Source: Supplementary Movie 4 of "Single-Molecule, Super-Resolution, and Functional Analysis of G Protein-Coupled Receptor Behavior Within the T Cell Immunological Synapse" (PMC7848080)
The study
The authors image G protein-coupled receptors and the G protein Gαi2 in primary human CD4+ T cells that form contacts (immunological synapses) with artificial supported lipid bilayers, and test how such receptors affect T cell activation.

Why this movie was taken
It follows Gαi2 live while T cell blasts land on an activating bilayer carrying anti-CD3 Fab' (UCHT1, engages the T cell receptor) and the adhesion ligand ICAM1. Cells were transfected with mRNA for Gαi2 fused to SNAP-tag. Panels, left to right: UCHT1 (green), ICAM1 (blue), Gαi2 (red), merge of the three colours, and interference reflection microscopy (IRM, gray), used to define the cell-bilayer contact. Fluorescence is probably TIRF (only the layer near the bilayer), as in the related experiments; the caption does not say. The printed clock runs from 0 to 385 s over 78 frames, about 5 s apart. Scale bar 5 µm.

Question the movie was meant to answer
How is Gαi2 distributed in the contact as it forms, relative to UCHT1 and ICAM1, and does this change with time?

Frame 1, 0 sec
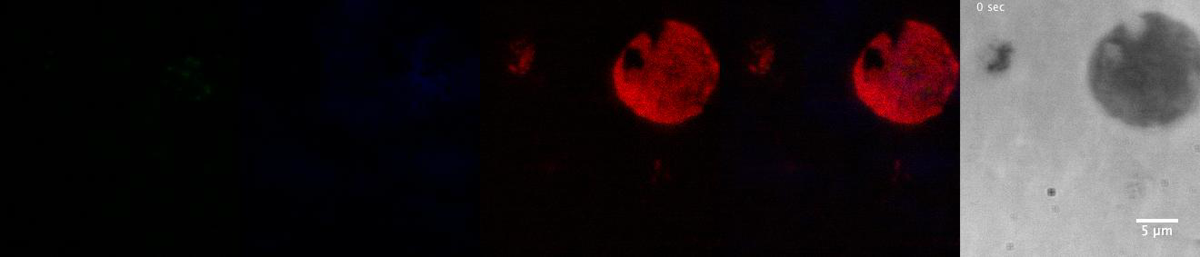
The CD4+ T cell blasts are building immunological synapses on a bilayer that stands in for an antigen-presenting cell. UCHT1 binds and clusters the T cell receptor, while ICAM1 binds the integrin LFA-1. In mature synapses, inward actin flow usually carries receptor microclusters to a central cluster [PMC6156151], surrounded by an ICAM1-rich adhesion ring and an actin-rich outer edge. Gαi2, held on the inner membrane leaflet by lipid anchors, couples chemokine receptors to signalling. The movie asks whether it spreads freely through this membrane or is sorted as the zones form.

Three contacts are at different stages. The largest has already spread to about 13 µm, so clock zero is not its moment of landing. Gαi2 covers nearly its whole footprint, slightly stronger at parts of the edge. It is missing from a notch and a small hole where IRM is also paler, so the membrane there is probably lifted off the bilayer rather than locally depleted of Gαi2. Beneath this cell, UCHT1 forms only faint, scattered clusters and ICAM1 is weakly and diffusely enriched, with no central cluster or clear ring yet. A smaller cell touches through a patch a few micrometres across, already carrying Gαi2 but no clear ligand accumulation, as expected if Gαi2 arrives with the membrane itself. A third is only starting to touch: faint Gαi2 specks lie over a barely visible IRM shadow, probably its first membrane protrusions reaching the bilayer.

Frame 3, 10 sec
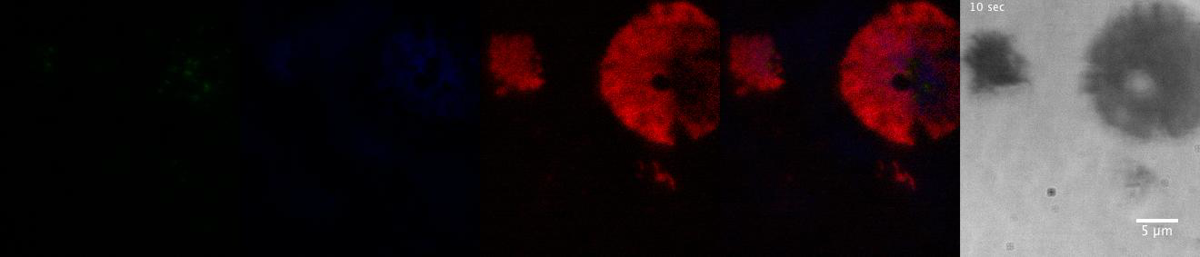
The larger T cell is still spreading fast, from about 13 to 17 µm in 10 s, so its edge advances at roughly 0.15–0.25 µm/s. Actin polymerisation probably drives this, with LFA-1 gripping ICAM1. The original notch and hole have largely closed and regained Gαi2, supporting the idea of lifted membrane. A new gap about 2 µm wide opens near the centre by 10 s, pale in IRM and without Gαi2, so it too is probably detached membrane.

A different change is starting beside that gap. Gαi2 falls to less than half its earlier brightness over a broad area where UCHT1 clusters and ICAM1 accumulate, and most of the drop happens within 5 s. IRM stays dark there, so loss of contact does not easily explain it. Gαi2 may be excluded from this receptor-rich zone or carried outward, and it stays strong in the newly spread margin on the free side.

The smaller cell's patch doubles to about 7 µm with a ragged edge. UCHT1 spots are clear beneath it by 5 s and ICAM1 by 10 s, after Gαi2 was already present. The third contact thickens into a Gαi2-bearing patch about 3 µm across, with hardly any ligand signal yet.

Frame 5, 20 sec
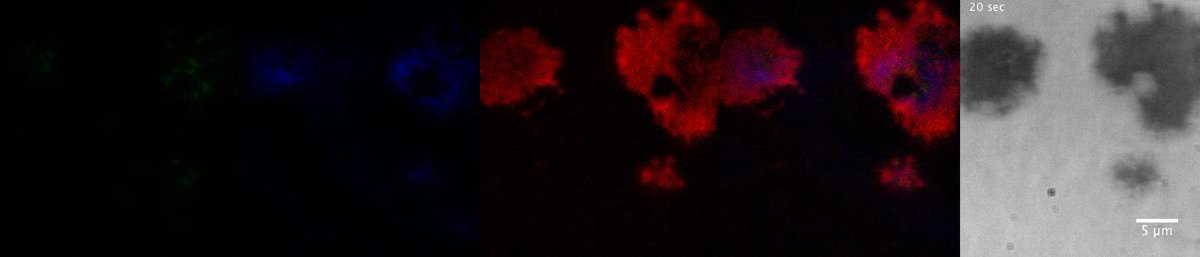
The larger T cell has switched from spreading to local retraction. Its free edge pulls back, becomes lobed by 15 s, and then lifts off along one flank, so the central gap lies almost at the border by 20 s. IRM shows the same loss, so Gαi2 leaves with the membrane. Actomyosin contraction or weak adhesion there could explain this.

Ligand sorting continues meanwhile. ICAM1 brightens into an irregular ring around a dark centre that includes the gap, while UCHT1 stays as separate clusters beside it. Part of the ring's hole is therefore lost contact, not a mature central cluster.

Gαi2 remains dimmer among the UCHT1 clusters, in a zone with one oddly straight, nearly fixed border. The same area was bright at 0 s, and margin beyond the dim zone is bright by 20 s, so fixed uneven illumination explains this poorly. The neighbouring membrane keeps its Gαi2, which argues against simple bleaching. Real redistribution is therefore likelier.

The smaller cell spreads to at least 10 µm, gathering ICAM1 centrally under widespread Gαi2. The third contact grows to about 5 µm, filled with Gαi2, as UCHT1 spots and then faint ICAM1 appear beneath it.

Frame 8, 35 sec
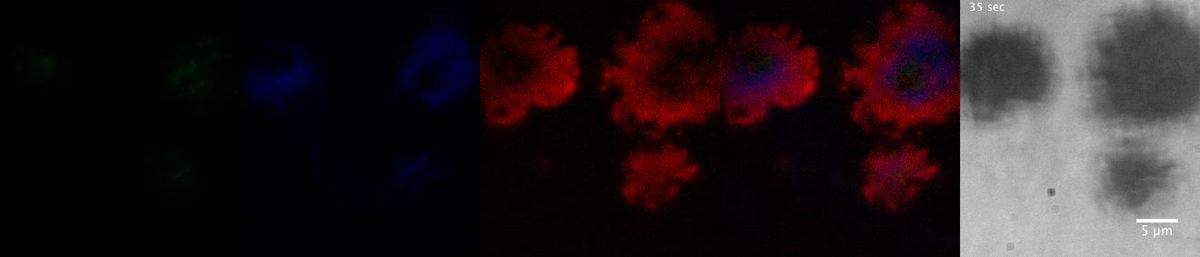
The larger T cell recovers from its retraction, and both older cells now sort Gαi2 away from the centre of the contact. The larger cell extends finger-like lobes and re-covers its bare flank. Its gap shrinks by 25 s and is uniformly dark in IRM by 30 s, so the membrane has settled back. Gαi2 stays weak there, although UCHT1 clusters lie inside and around the hole in the ICAM1 ring, so that hole is no longer explained by lost contact.

The smaller cell independently develops a dim Gαi2 centre over its UCHT1, bordered by an ICAM1 crescent, with IRM still dark. Its core falls from about 70% of the margin's Gαi2 brightness at 20 s to under half by 25–35 s. The larger cell's dim zone becomes rounder, so both cells now show depletion shaped by the synapse itself. Gαi2 is probably excluded from the crowded receptor zone or carried outward, though bleaching of older membrane could add to it.

The third contact grows from about 5 to 9 µm and gathers faint ligand but shows no clear Gαi2 depletion, suggesting that sorting follows spreading and early ligand engagement.

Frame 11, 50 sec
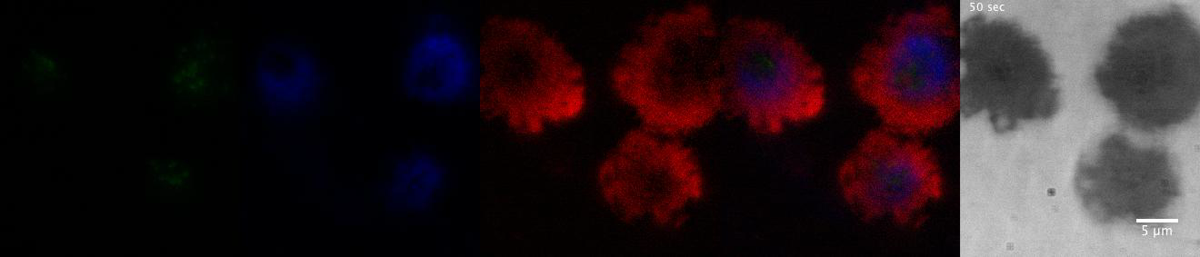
The third T cell now repeats the sorting seen in the older two, so Gαi2 depletion looks like a regular stage of synapse formation. Its footprint grows from about 9 to 12 µm as separate lobes widen and partly merge, and IRM becomes darker and more even, meaning closer contact. Its Gαi2, nearly even at 35 s, fades in the middle by 45 s and forms a clearer rim by 50 s, while UCHT1 clusters and ICAM1 gather beneath the dim area. The central signal had held steady from 15 to 40 s and then halved within 10 s, so gradual bleaching is an unlikely cause. The delay also means that a contact about 50 s old, counted from its first specks, sorts Gαi2 only after wide spreading. Exclusion by crowded receptors and adhesions, or outward transport, still fits.

In the first small cell, the ICAM1 crescent closes further around the UCHT1 zone. Gαi2 is strongest outside the ICAM1, so the integrin-rich zone is probably also partly depleted. The largest cell smooths its fingered edge, perhaps as protrusion becomes more uniform, but its UCHT1 remains in separate clusters.

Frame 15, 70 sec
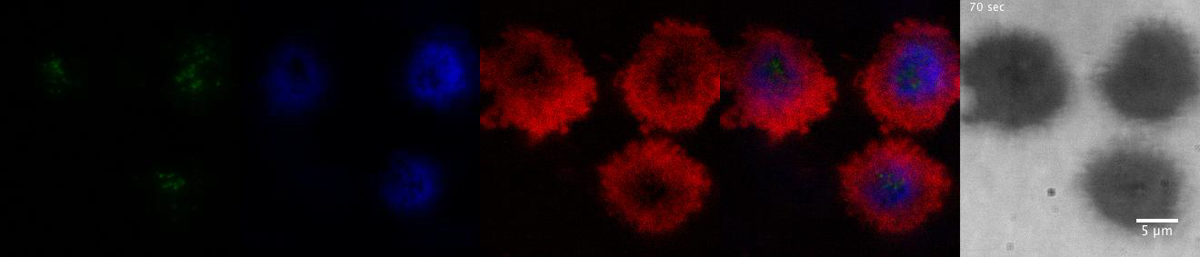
The three T cells are settling from ragged spreading into rounder synapses, with Gαi2 sorting now radial in all of them. The last cell to land loses a wedge of contact at its edge by 55 s, then re-covers it by 65 s. Gαi2 disappears and returns with the IRM contact, and the restored margin is promptly Gαi2-rich, as expected if the protein moves in with fresh membrane. Protrusion driven by actin probably closes the notch.

Beneath its centre, Gαi2 becomes a more distinct dark spot over UCHT1 while IRM stays dark, so depletion deepens without loss of contact. ICAM1 overlaps the surrounding area of intermediate Gαi2.

The largest cell contracts by about 2 µm and draws away from this neighbour, keeping its Gαi2 rim and scattered UCHT1 clusters. The remaining cell rounds out, and its UCHT1 stays within the small hole in its ICAM1 ring. UCHT1 clusters sharpen in every cell at once by 55 s, probably from refocusing rather than sudden clustering.

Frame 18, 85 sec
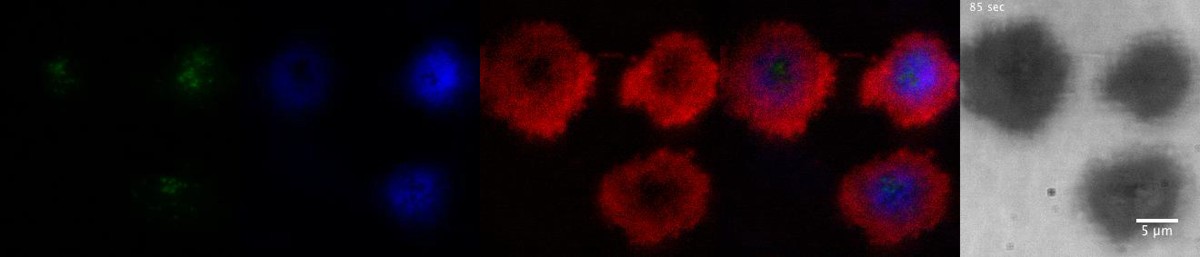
The first T cell to spread is now contracting and compacting its synapse, while its neighbour keeps widening. The contracting cell peels off one flank by 75 s, leaving a Gαi2-rich lobe that blunts by 85 s as another edge withdraws. IRM contact shrinks too, so this is real de-adhesion, probably driven by actomyosin tension. A thin Gαi2-positive thread, faintly visible in IRM, spans much of the gap to the neighbour. It may be a retraction fibre or membrane tether.

Inside this cell, UCHT1 clusters draw closer together and ICAM1 becomes brighter and more compact around a small hole. Inward transport or passive crowding could do this. Its dim Gαi2 interior shrinks with the footprint but remains within a bright margin.

The neighbour re-covers its bare edge with Gαi2-bearing membrane and keeps its depleted centre over UCHT1. The last cell to land keeps its pattern, but IRM pales beside its centre, so slight membrane lifting may now add to its Gαi2 dimming.

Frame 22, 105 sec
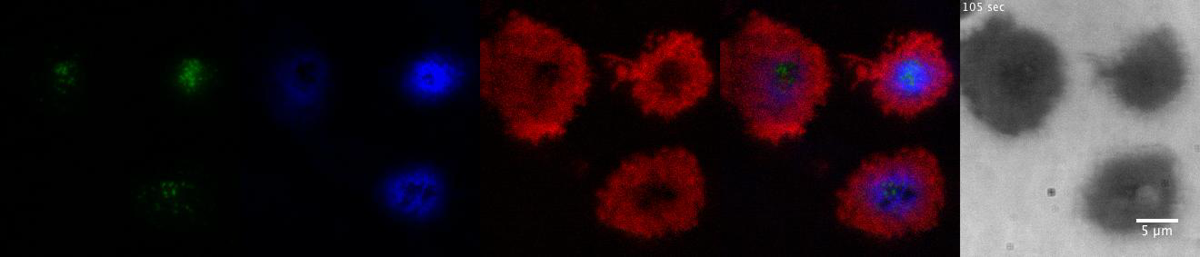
The contracting T cell is maturing into a more clearly zoned synapse. Its footprint narrows, UCHT1 clusters gather into a compact central group and ICAM1 concentrates around and over them, while Gαi2 becomes a distinct annulus around a dim core 3–4 µm wide, about a third as bright as the margin. IRM stays dark beneath that core, so the membrane remains attached, which favours exclusion or outward transport of Gαi2. Centripetal actin flow probably drives the ligand compaction, although UCHT1's sharp look at 105 s in every cell partly reflects refocusing.

The lobe facing the neighbour is withdrawn by 95–100 s, leaving a nearly round contact and only wispy Gαi2 threads in the gap. By 105 s a new short, branched, Gαi2-rich stalk with IRM contact leaves the margin on that side. It reaches toward the line of the earlier thread, so fresh protrusion, perhaps along an adherent remnant, fits better than a fibre left by retraction.

The neighbour pushes out a pointed, Gαi2-rich lobe until about 100 s, then blunts it. Its ICAM1 signal stretches faintly toward this lobe, probably as new LFA-1 bonds form.

In the last cell to land, the pale IRM patch becomes more distinct and partly overlaps the Gαi2-poor centre, so lifted membrane probably contributes to dimming there.

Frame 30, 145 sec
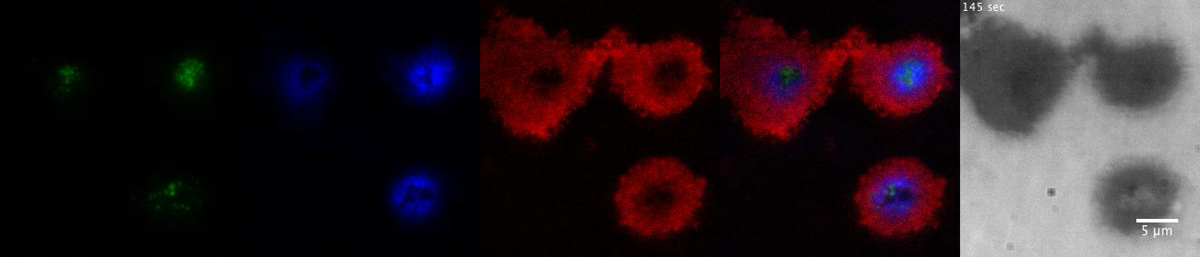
The compacting T cell reverses and spreads again. Its stalk widens into a broad, ragged lobe by 120 s, touches the neighbour through a fine bridge around 130 s, and becomes a thicker arched connection by 145 s. IRM darkens along it, so this is adherent membrane. Renewed actin-driven protrusion probably builds the lobe, and the neighbour also extends toward the junction, but fusion cannot be inferred. Gαi2 fills the bridge without obvious UCHT1 or ICAM1, supporting delivery with membrane rather than with these ligands.

Behind this active margin, the Gαi2-poor core persists over the UCHT1 cluster at about a third of the margin's brightness, so central sorting withstands re-spreading.

The last cell to land instead draws in one flank, narrowing from about 13 to 11 µm into a rounder Gαi2 annulus around compact ICAM1. Its single pale IRM patch breaks into an irregular, wider central area. Gαi2 over its UCHT1 clusters nevertheless becomes less dim, rising from about a third to half or more of the margin. Contraction may push Gαi2-bearing membrane back inward there, so its depletion does not simply track lifting.

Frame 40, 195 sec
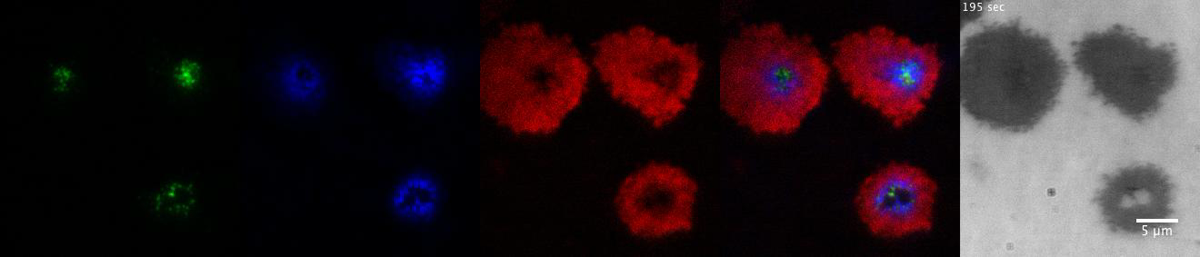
The two neighbouring T cells give up their bridge and go back to separate synapses, so they did not fuse. By 155 s the arched connection has gone, leaving a gap of about a micrometre or less that fine Gαi2-positive edges nearly close again. The compacting cell keeps what it gained: the lobe widens and merges into an angular, adherent footprint about 12 µm across, while its neighbour rounds up. Actin-driven protrusion has probably become biased toward one side.

Gαi2 fills this new margin, but its dim core stays with the compact UCHT1 and ICAM1, now about 2 µm off-centre on the side away from the neighbour. IRM is dark beneath it. The depleted zone therefore follows the receptor cluster rather than the geometric centre of the cell, favouring local exclusion. The core is becoming less empty, however: its Gαi2 rises from about 0.3 to 0.4 of the margin's brightness.

The separate third cell differs: a patch beneath its centre becomes almost as pale as bare bilayer, sharper partly through refocusing. Lifted membrane probably explains much of its Gαi2 hole, making it weak evidence for exclusion, although UCHT1 clusters remain in and around it.

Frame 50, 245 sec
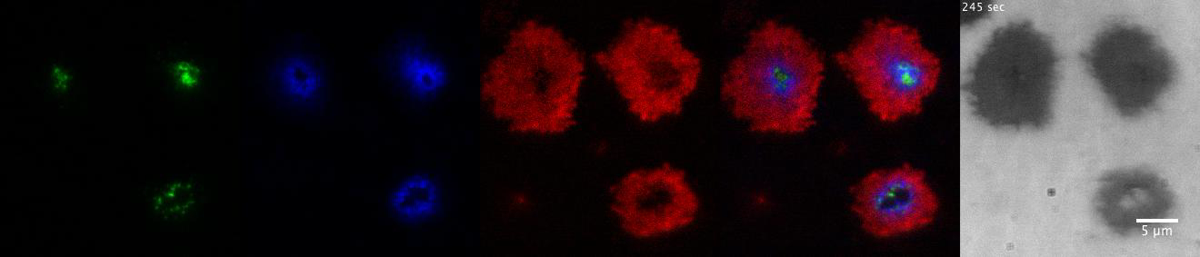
The synapses are holding their zones while their margins keep probing, so central organisation is more stable than the outer edge. The two neighbouring T cells form a second, thinner bridge by 225–230 s. It narrows and stretches by 235 s and breaks by 245 s, leaving a pointed Gαi2-rich remnant on the re-spread cell. IRM shows a matching adherent thread. This looks like brief protrusion followed by retraction, probably reflecting competing actin growth and contractile tension.

That cell also draws in its angular footprint by about 1 µm. Its Gαi2-poor core stays over the UCHT1 cluster, where IRM remains dark, but it has partly refilled: Gαi2 there now reaches about half the margin's brightness. ICAM1 forms a clearer ring with a small hole around UCHT1. Exclusion is therefore incomplete or reversible; Gαi2 may leak back, or Gαi2-bearing vesicles may gather above the centre.

The neighbour keeps the same nested order and a deep core at about a third of its margin, while a tiny pale IRM speck appears at its centre from 235–240 s, probably local membrane lifting.

In the separate third cell, Gαi2 still surrounds the ICAM1 ring. Its pale IRM area widens rather than closes, so lifted membrane continues to explain much of its Gαi2 hole.

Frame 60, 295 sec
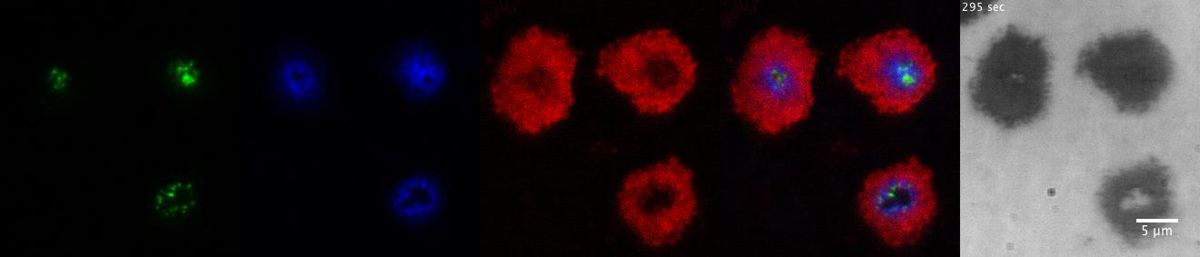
Gαi2 now refills the neighbour's centre too, while the synapses keep their nested ligands and their edges stay restless. In the neighbour, core Gαi2 rises from about a third to over half of the margin's brightness between 245 and 295 s as the cell narrows, though UCHT1 stays put within its ICAM1 ring. Its small pale IRM spot enlarges from about 280 s, so membrane is probably lifting there even as Gαi2 returns. Lifting therefore neither began the depletion nor deepens it. Contraction may push Gαi2-bearing membrane inward, or vesicles may gather there. In killer T cells, the centrosome and granules reach the synapse centre within minutes [PMC4448150].

The re-spread T cell repeatedly probes toward this neighbour: it puts out a thin Gαi2-positive projection at 255 s, separate fingers by 270 s and a pointed lobe by 280 s that blunts by 295 s, without forming another lasting bridge. Its half-depleted core remains with the off-centre UCHT1 cluster, so edge protrusion, probably actin-driven, still does not disturb central sorting.

The separate third cell keeps a deep Gαi2 hole over its pale IRM patch. UCHT1 clusters border the hole rather than merging, perhaps because poor central contact hinders their consolidation.

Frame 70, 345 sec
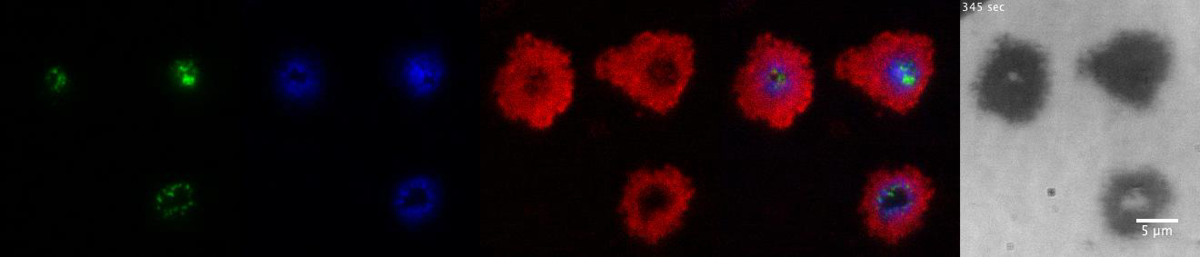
The synapses persist in a near-steady state in which contractile and protrusive edges keep remodelling around the existing UCHT1–ICAM1 centres. The neighbour cell draws in by about 1.5 µm along its long axis and rounds up, probably under actomyosin tension. UCHT1 and ICAM1 stay central as it does so. Its pale IRM spot grows and becomes more distinct by 345 s, yet core Gαi2 continues to recover, to about 60% of the margin. Its central depletion is thus now weak, and lifting does not deepen it. In helper T cells, central receptor can be shed as vesicles into the synaptic cleft [PMC6748831]; such material could hold membrane off the bilayer here, but no marker reports it.

The re-spread cell stays polarised toward this neighbour. Its lobe frays into short fingers by 320 s, tapers to a point by 335 s, then blunts without bridging. Gαi2 fills each protrusion, while the core over UCHT1 holds at about half the margin's brightness where IRM is dark, so partial exclusion there has levelled off.

The third cell still has a pale central patch inside its Gαi2 annulus, whose hole is now the deepest of the three. Its UCHT1 clusters lie mostly around that patch, consistent with poor contact preventing their consolidation.

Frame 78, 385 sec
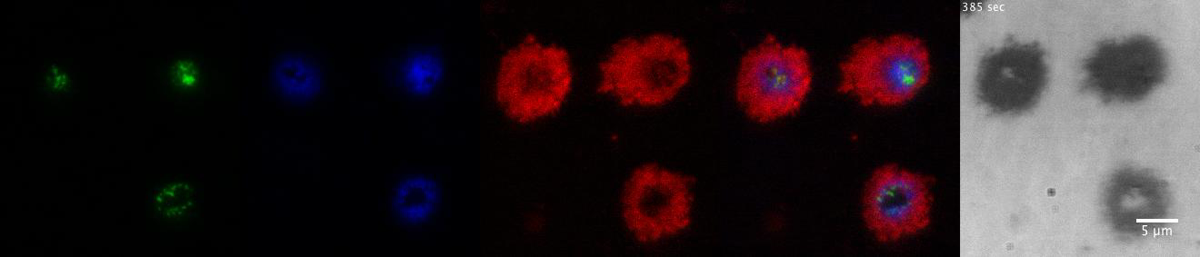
The synapses end the movie with their ligand zones intact, while the re-spread T cell pulls in its polarised margin. Short Gαi2-positive projections form and retract along its flank from 350 to 360 s, and another appears near 380 s. By 385 s its tapered lobe has blunted into a compact oval, and the long axis has shortened slightly, from about 12 to 11 µm. Contraction now probably outweighs protrusion. Its UCHT1 cluster stays off-centre within ICAM1 and beneath a core that still holds only about half the margin's Gαi2. IRM remains dark there, so partial depletion outlasts both spreading and shrinkage.

The neighbour shrinks and rounds, and its Gαi2 core is now shallow, at about 60–65% of the margin, around a small pale IRM spot. The third cell changes little: UCHT1 still surrounds a poorly attached centre with a deep Gαi2 hole.

Overall, Gαi2 enters with spreading membrane, becomes strongly depleted centrally within a minute, then partly returns in the two well-attached cells. Local, incomplete exclusion is likely where contact is close, but the movie cannot separate molecular crowding from outward transport, nor say whether the late signal is plasma membrane or vesicles. Membrane lifting probably deepens the hole in the third cell.

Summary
T cell blasts build synapses by spreading adherent membrane over UCHT1 and ICAM1, then sorting receptors and integrins into nested zones. At 0 s, Gαi2 covers nearly the whole contact of the first cell to spread, absent only where IRM suggests lifted membrane, while two smaller contacts are just beginning. By 20–35 s, UCHT1 clusters and ICAM1 accumulate while Gαi2 dims among them; the last cell to spread repeats this abruptly between 40 and 50 s. From 75 to 105 s the first cell contracts, compacting UCHT1 within ICAM1 and leaving Gαi2 as an outer annulus. It then re-spreads, forming transient Gαi2-filled bridges to its neighbour around 130–150 s and 225–240 s, which break without fusion. Its edge keeps probing until it draws in by 385 s. The ligand zones persist, but Gαi2 partly refills the centres of this pair: the first cell's from about 160 to 210 s, the neighbour's from about 250 s. Actin polymerisation, actomyosin tension and LFA-1 adhesion probably drive the shape changes, but none was imaged. The third cell retains a poorly attached centre ringed by scattered UCHT1 clusters.

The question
Gαi2 begins almost throughout the contact (0 s) and becomes depleted over UCHT1 by 35–50 s. It is strongest outside the ICAM1 zone and intermediate where they overlap, so sorting is graded. The depletion then changes with time. The first cell's core holds about 0.3 of its margin's brightness at 105–160 s but 0.5 from about 210 s to the end; the neighbour's rises from about 0.3 before 250 s to 0.6 or more by 345–385 s. The third cell stays near 0.3–0.45 after 195 s, so a general focus or display change does not explain the refilling. The movie answers distribution and timing clearly for three cells, but the mechanism only partly. The first cell at 105–160 s is the best evidence for exclusion, because IRM stays dark beneath its dim core. Lifting confounds the third cell from about 105 s. A pale spot appears in the neighbour from 235–240 s, yet its Gαi2 rises as the spot grows, so lifting does not drive that cell's depletion. Exclusion, outward transport and general loss of central membrane signal remain unseparated without a membrane marker.

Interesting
First, the re-spread cell repeatedly extends Gαi2-rich lobes toward its neighbour (105–345 s). This could be cell-to-cell sensing, or regrowth along an adherent remnant, since a thread spanned the gap before the stalk appeared. The bias is clear in this one pair, its cause uncertain. Compare isolated and paired cells, with an actin reporter and pertussis toxin to block Gαi signalling.

Second, the third cell's UCHT1 comes to ring a pale IRM centre (105–385 s). Poor contact may prevent consolidation, or shed receptor vesicles, known from helper T cell synapses [PMC6748831], may hold the membrane off. The association is clear, causality weak. Variable-angle TIRF with membrane and vesicle markers, across many cells, could distinguish these.

Third, Gαi2's dim core follows the off-centre UCHT1 cluster through re-spreading and contraction (145–385 s), suggesting that local organisation, not cell geometry, sets it. Yet the core half-refills while UCHT1 stays compact, so UCHT1 clustering alone does not fix how much Gαi2 is kept out. Contraction pushing membrane inward, easing of crowding, or Gαi2-bearing vesicles polarising to the centre could all refill it. I am fairly confident of both observations. Omit UCHT1 or ICAM1 in turn, inhibit actin, and use FRAP or single-molecule tracking alongside a lipid-anchored control protein and a vesicle marker.

